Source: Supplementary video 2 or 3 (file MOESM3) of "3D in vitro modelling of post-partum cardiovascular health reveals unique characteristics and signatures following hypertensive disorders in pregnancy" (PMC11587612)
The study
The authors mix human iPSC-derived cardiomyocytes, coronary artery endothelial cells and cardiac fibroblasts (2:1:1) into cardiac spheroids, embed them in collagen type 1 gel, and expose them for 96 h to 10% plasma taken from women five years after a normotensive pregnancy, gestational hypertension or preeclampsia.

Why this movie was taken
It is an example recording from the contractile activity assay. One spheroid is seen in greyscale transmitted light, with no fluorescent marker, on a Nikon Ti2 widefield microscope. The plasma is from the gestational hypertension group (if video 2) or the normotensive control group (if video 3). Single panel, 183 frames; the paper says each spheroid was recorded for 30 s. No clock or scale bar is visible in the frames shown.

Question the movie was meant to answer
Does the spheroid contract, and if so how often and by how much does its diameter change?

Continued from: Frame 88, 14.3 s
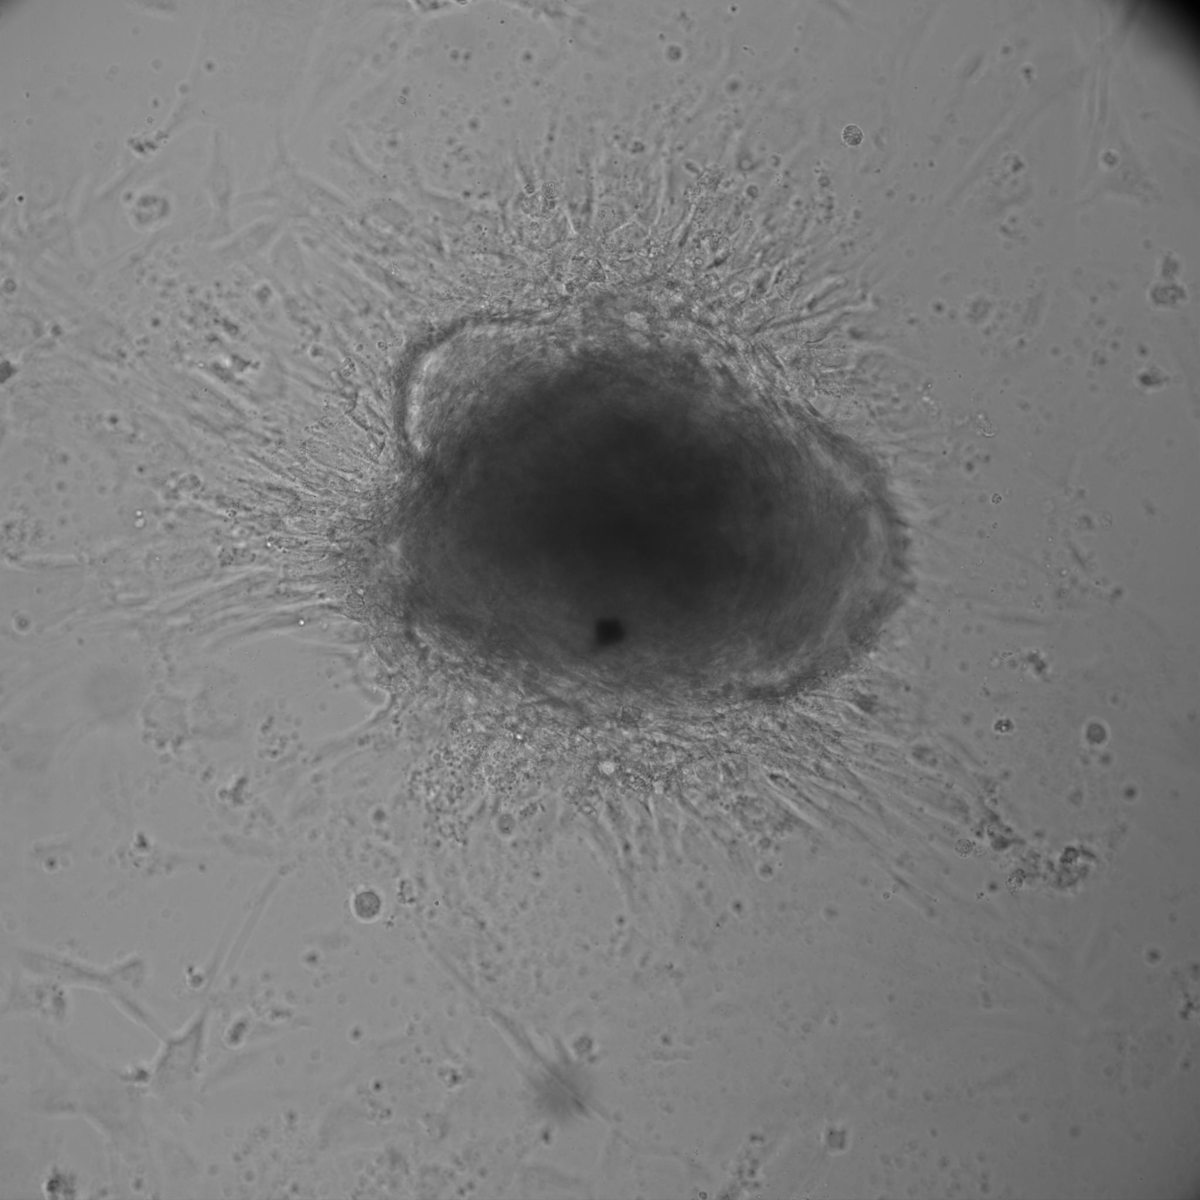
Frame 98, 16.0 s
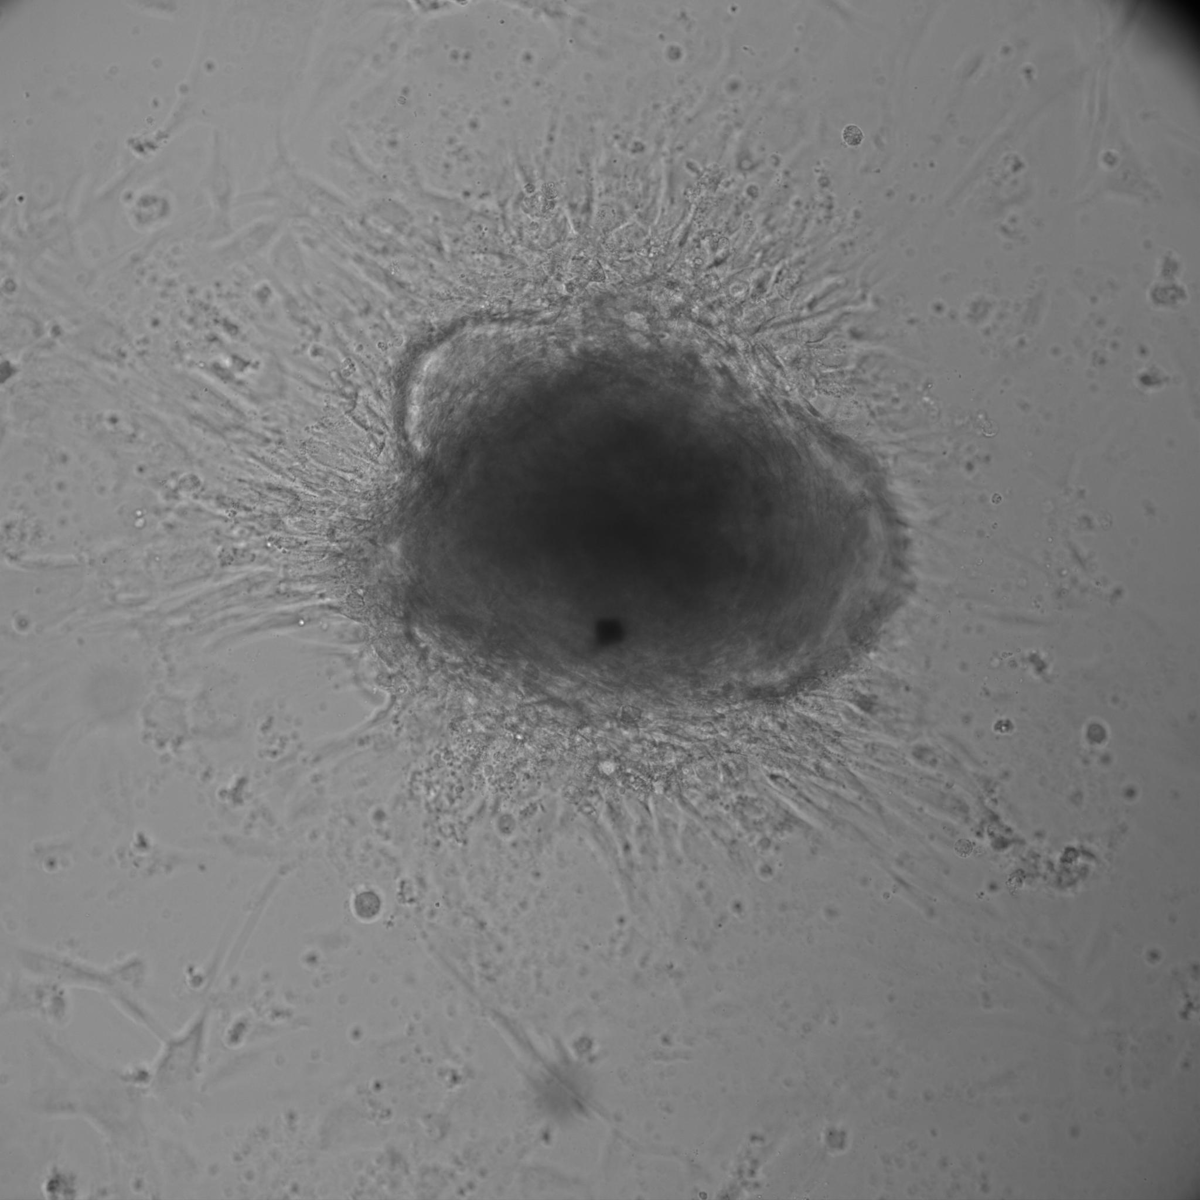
The cardiomyocytes are in diastole from 14.3 to 16.0 s. The translucent shoulder stays rounded, and the dark inclusion and the tissue inside the opposite flank keep their resting places throughout.

The pause since the sixth onset, near 13.4 s, is now about 2.6 s. That equals the longest interval so far, so the next beat is due but not clearly late, and a quiet spell of this length is part of the ordinary cycle. The steady resting shape suggests that crossbridge tension has settled to its diastolic level, with no slow creep that would point to contracture. Pacemaker current and calcium cycling are probably bringing the membrane back toward threshold, but neither is visible without a voltage or calcium reporter.

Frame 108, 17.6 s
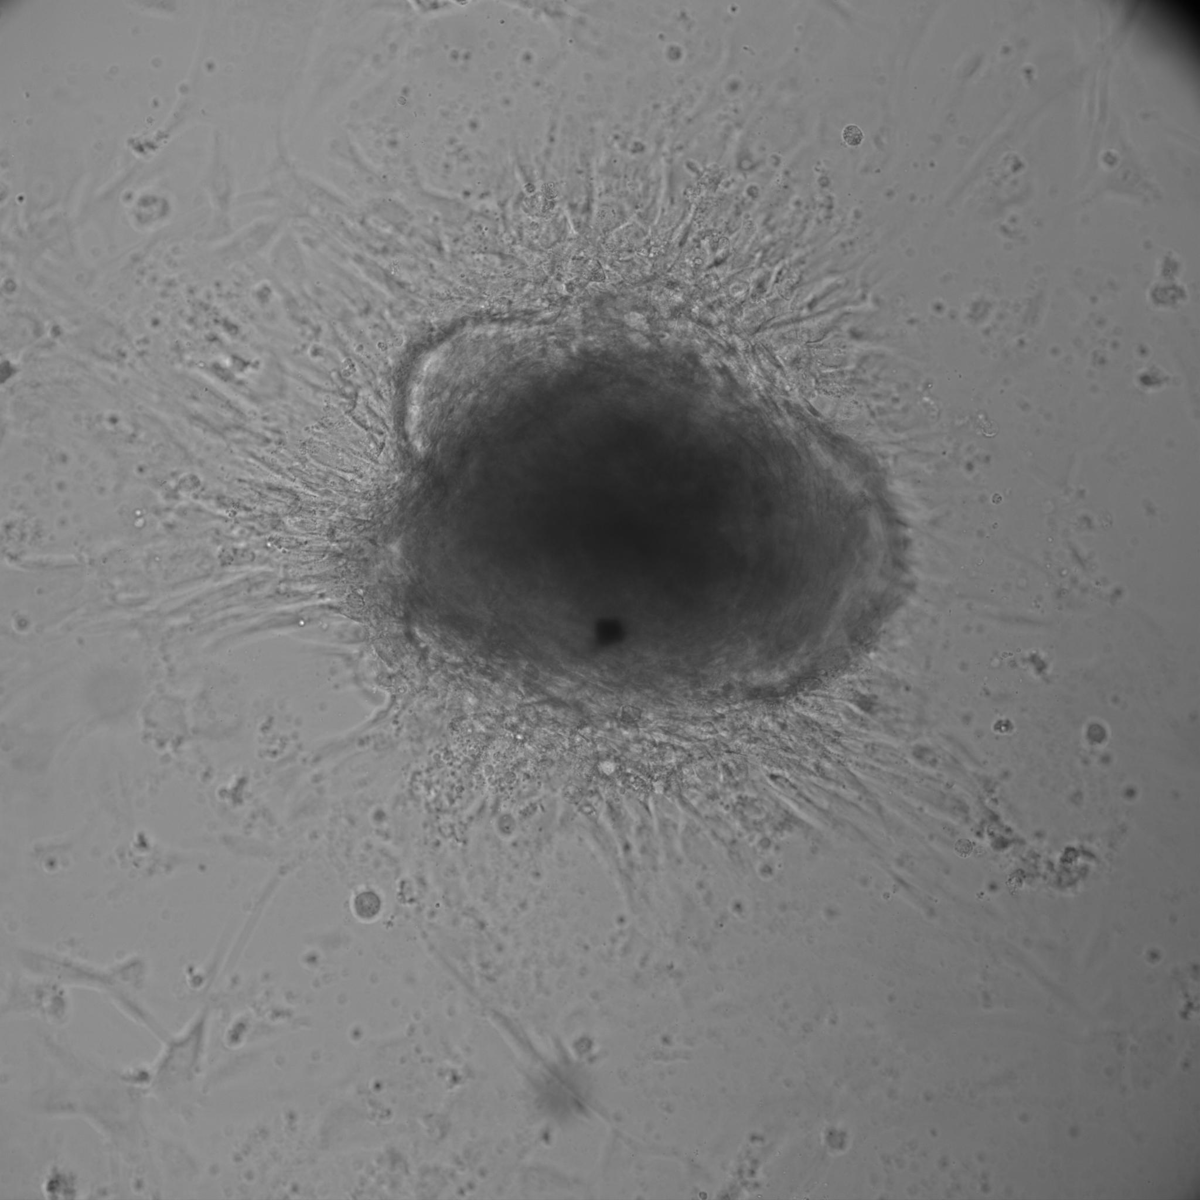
The cardiomyocytes have fired a seventh time and relaxed. Just after 16.0 s the translucent shoulder begins to deform. It is fully buckled at about 16.3 s, with the bright fold at its corner and the dark inclusion shifted toward the nearest margin. It reopens over the next few tenths of a second, and the tissue is at rest from about 16.8 s to 17.6 s.

The interval from the sixth onset is about 2.7 s, the longest so far but close to the others, which run from 2.3 to 2.6 s. Seven beats in 17.6 s fit a rate near 24 per minute. A variation of a few tenths of a second is ordinary for a spontaneous pacemaker, whose drift to threshold varies from cycle to cycle, so it need not reflect failed impulses or a plasma effect. The twitch reached the usual size and lasted about 0.8 s, so contraction and relaxation were not altered by the slightly longer rest.

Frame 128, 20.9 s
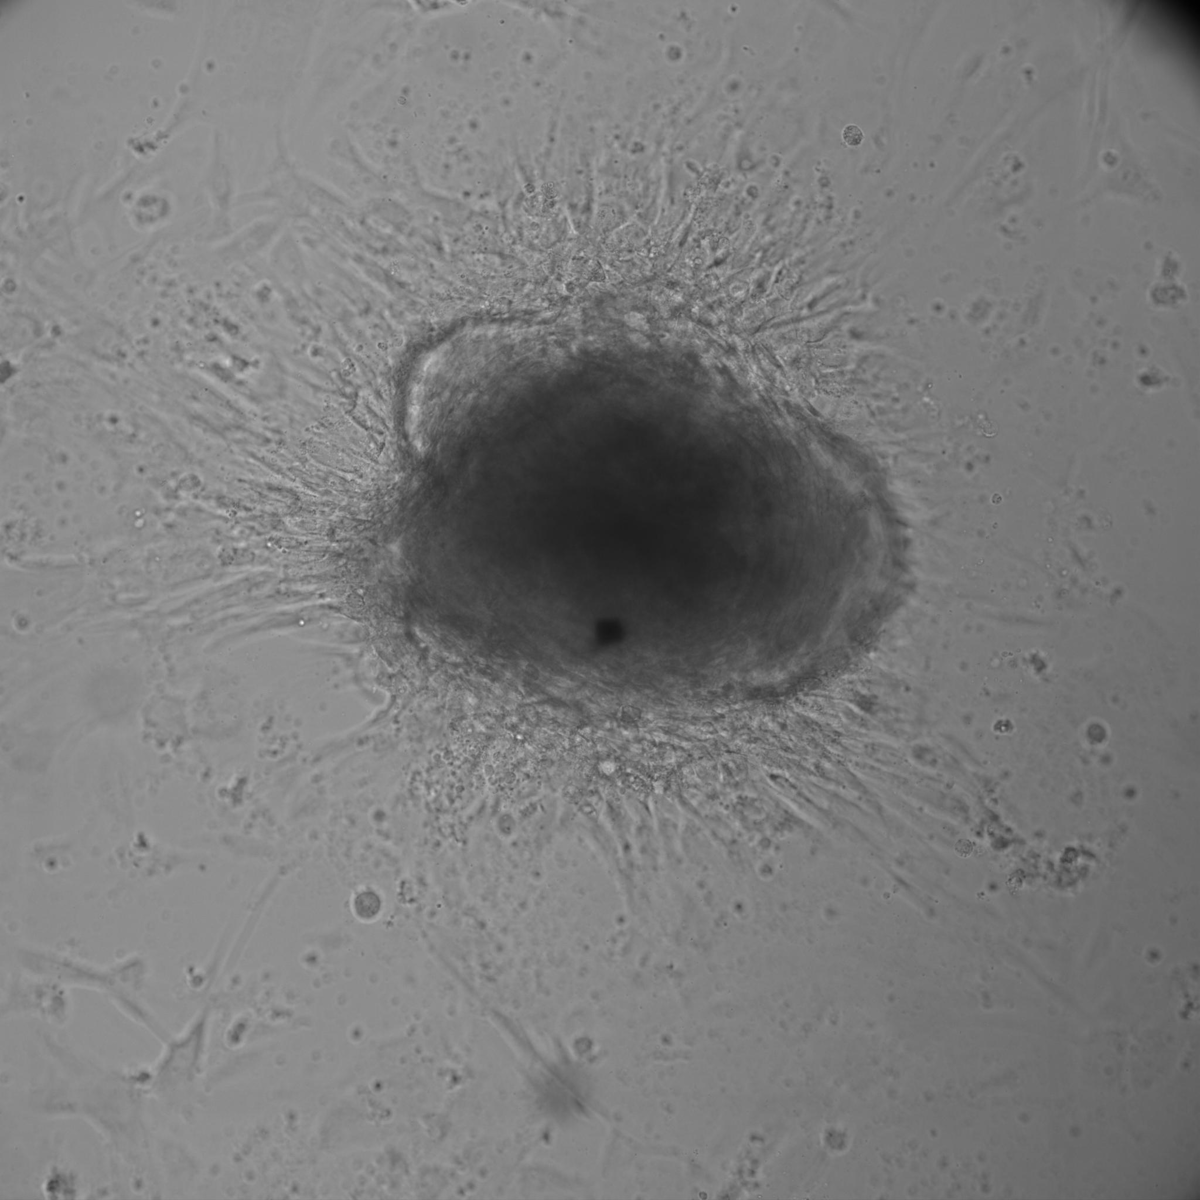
The cardiomyocytes have fired an eighth time, at full strength, and are back in diastole. The spheroid is at rest at 18.5 s. By 18.6 s the translucent shoulder is clearly deformed, and at 18.8 s it is fully buckled, with the bright fold at its corner, the tissue inside the opposite flank drawn inward and the dark inclusion shifted toward the nearest margin. The shoulder reopens between 19.0 and 19.3 s, and the tissue reaches rest at about 19.5 s and holds through 20.9 s.

The peak displacement equals that of the earlier beats, so there is no sign of weaker force or of fewer cells being recruited. The interval from the seventh onset is about 2.4 s, and the rhythm remains near 24 per minute. The twitch lasted about 0.9 s, with a small residual deformation late in relaxation like that of the third and sixth beats. By 20.9 s about 2.4 s have passed since this onset, so the next beat is due.

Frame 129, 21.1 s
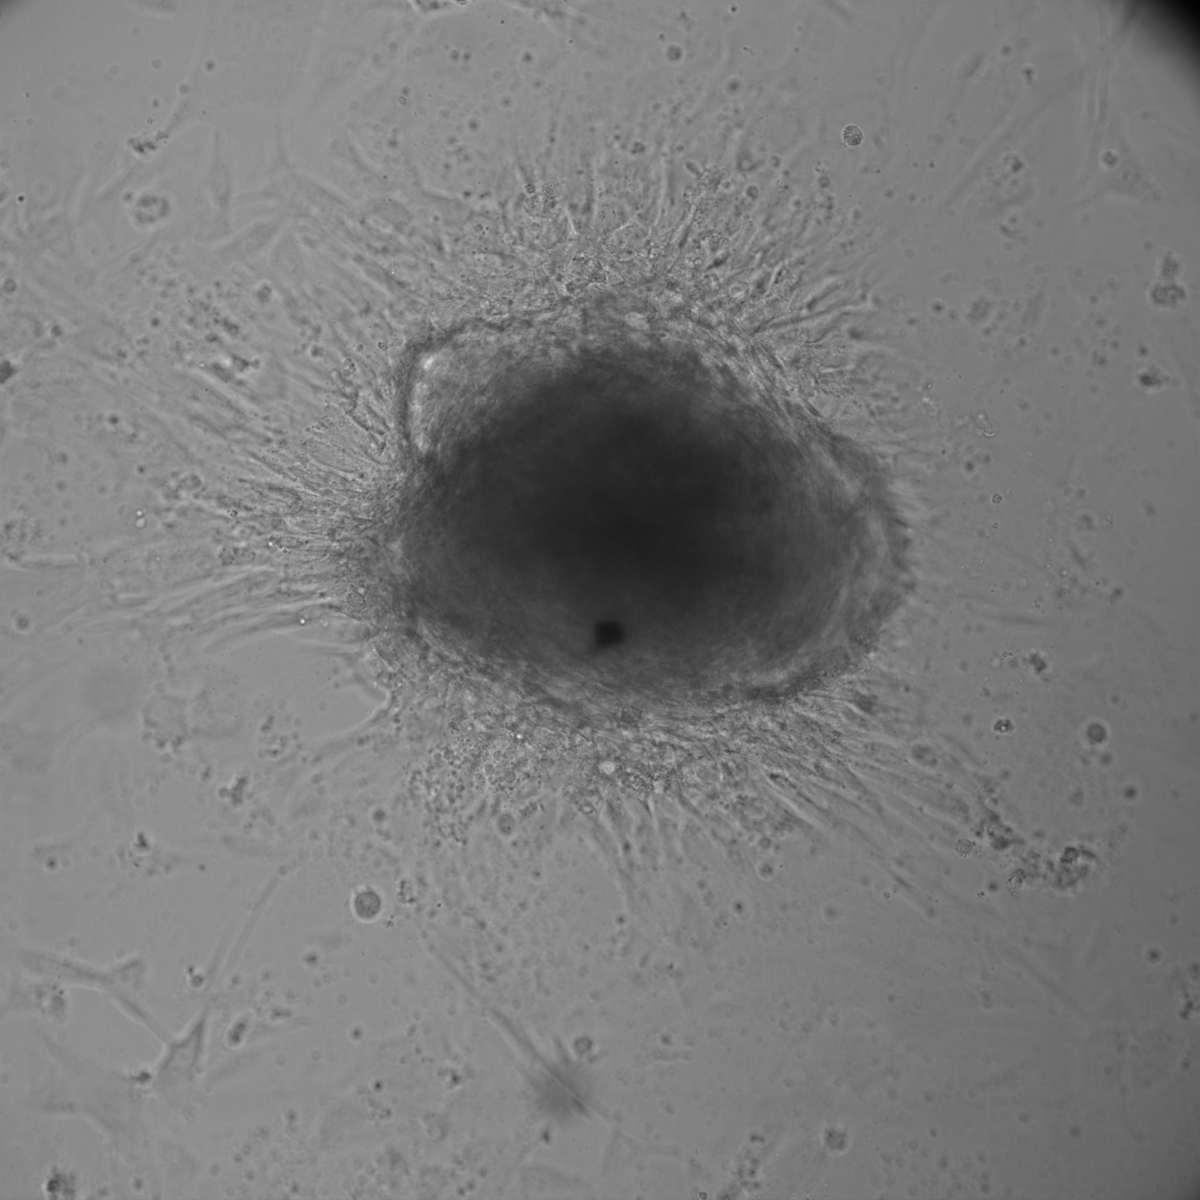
The cardiomyocytes have fired a ninth time. Between 20.9 and 21.1 s the translucent shoulder buckles, the bright fold returns at its corner, tissue inside the opposite flank draws inward and the dark inclusion shifts toward the nearest margin. This is the pattern of every earlier beat, at the same size.

The interval from the eighth onset is about 2.4 s. Eight intervals now lie between 2.3 and 2.7 s, averaging about 2.5 s, or 24 beats per minute. A loosely timed pacemaker with every impulse captured explains this without paired or failed beats. Deformation goes from rest to near its peak within about one sixth of a second, so the excitation must cross the tissue faster than these frames can follow. Synchronous firing across gap junctions is the likely reason, but conduction itself could only be mapped with voltage or calcium imaging.

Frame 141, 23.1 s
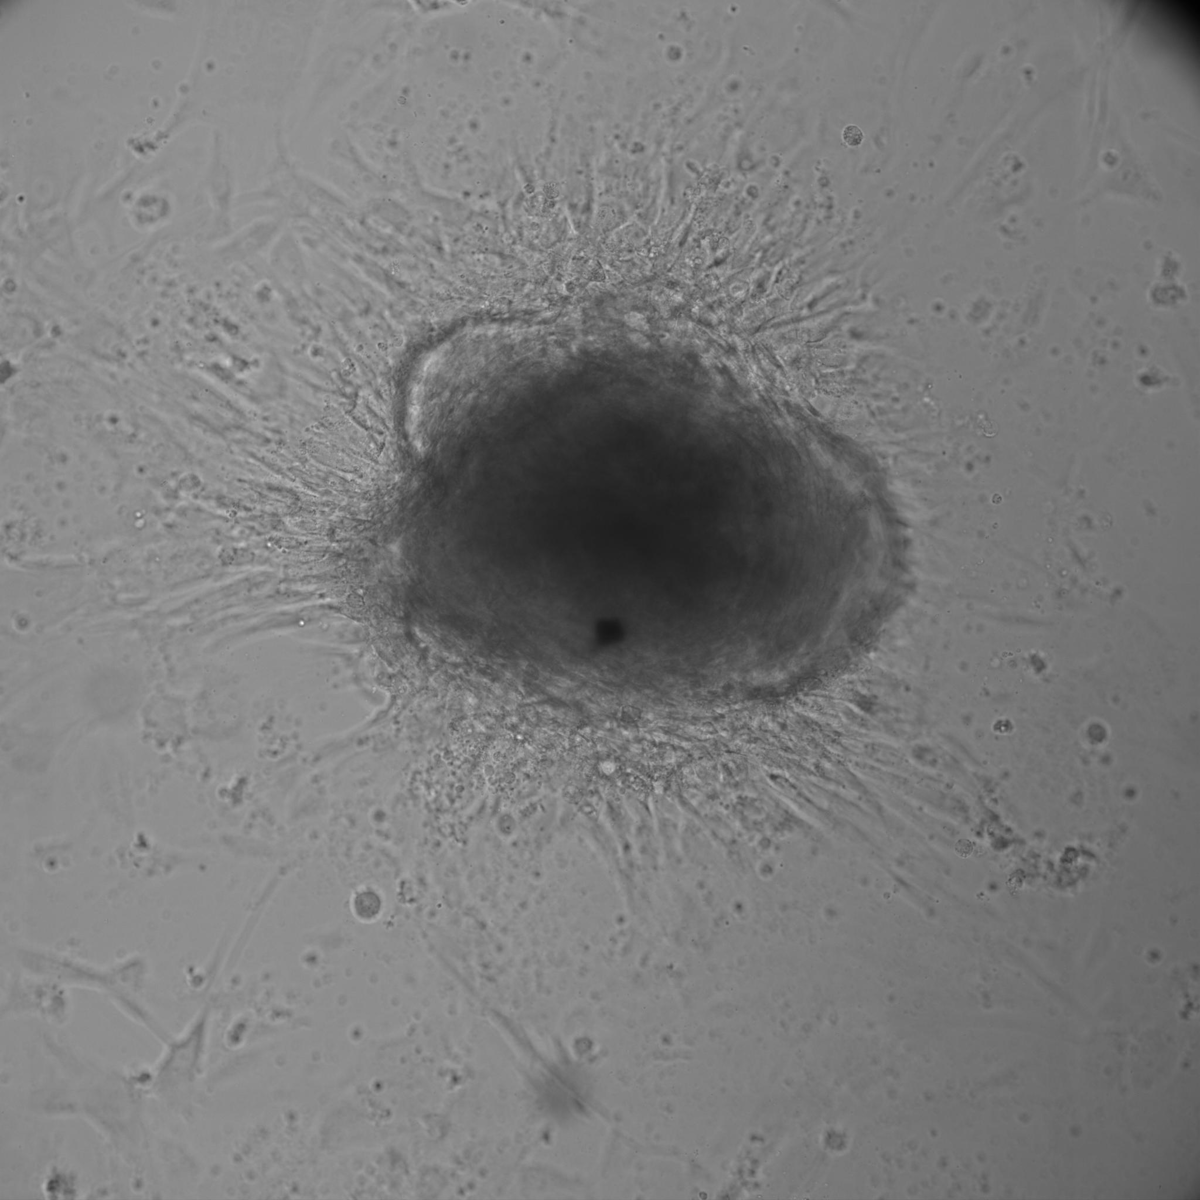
The cardiomyocytes have relaxed from the ninth twitch and the spheroid is back in diastole. The bright fold in the translucent shoulder is already opening at 21.4 s, and the rim is rounded by about 21.6 to 21.8 s. Tissue inside the opposite flank has moved outward and the dark inclusion has eased back toward the core, with little change through 23.1 s. The twitch lasted roughly 0.7 s, among the shorter ones so far.

Recovery is again complete, which suggests that calcium removal and crossbridge detachment keep pace with this slow rhythm easily. About 2.1 s have passed since the onset. Intervals have run from 2.3 to 2.7 s, so the next beat is not yet overdue.

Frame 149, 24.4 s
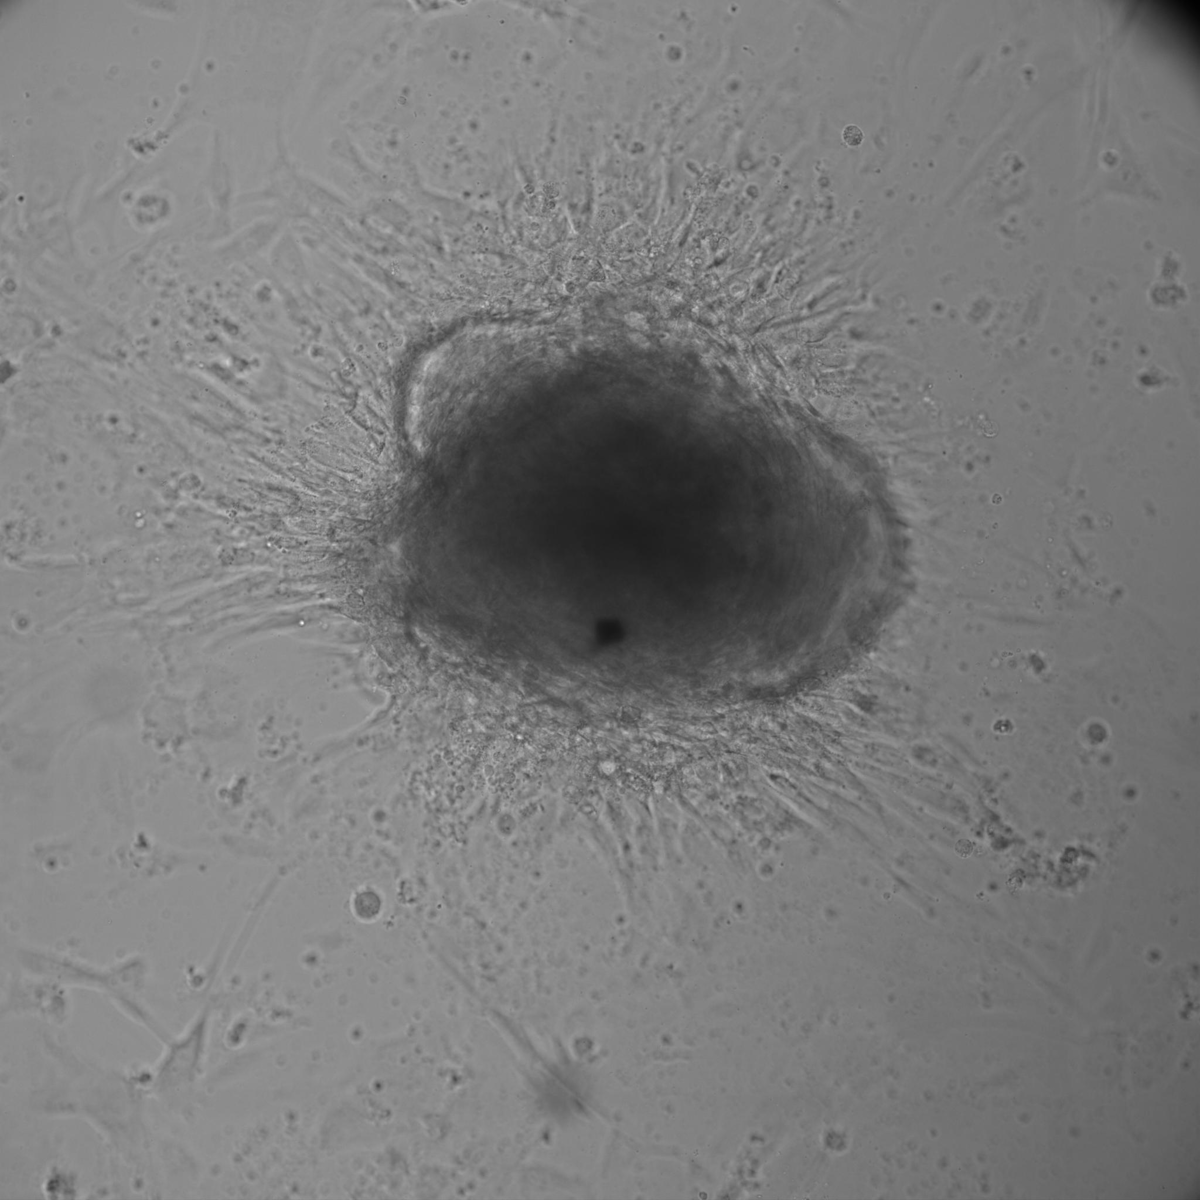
The cardiomyocytes have fired a tenth time and relaxed. The tissue is at rest at 23.1 s, partly deformed by 23.2 s and at peak by 23.4 s, with the translucent shoulder buckled, the bright fold at its corner and the inner opposite flank drawn inward. The shoulder has rounded out by about 23.9 s and stays so to 24.4 s.

The interval from the ninth onset is about 2.2 s, the shortest of the recording so far, against an earlier range of 2.3 to 2.7 s. The contraction nevertheless reached its usual size, and the twitch lasted about 0.75 s. The sarcoplasmic reticulum therefore probably refills, and calcium release recovers, well within 2.2 s. One slightly early beat is compatible with ordinary pacemaker jitter; a triggered beat is also possible but nothing in its shape sets it apart.

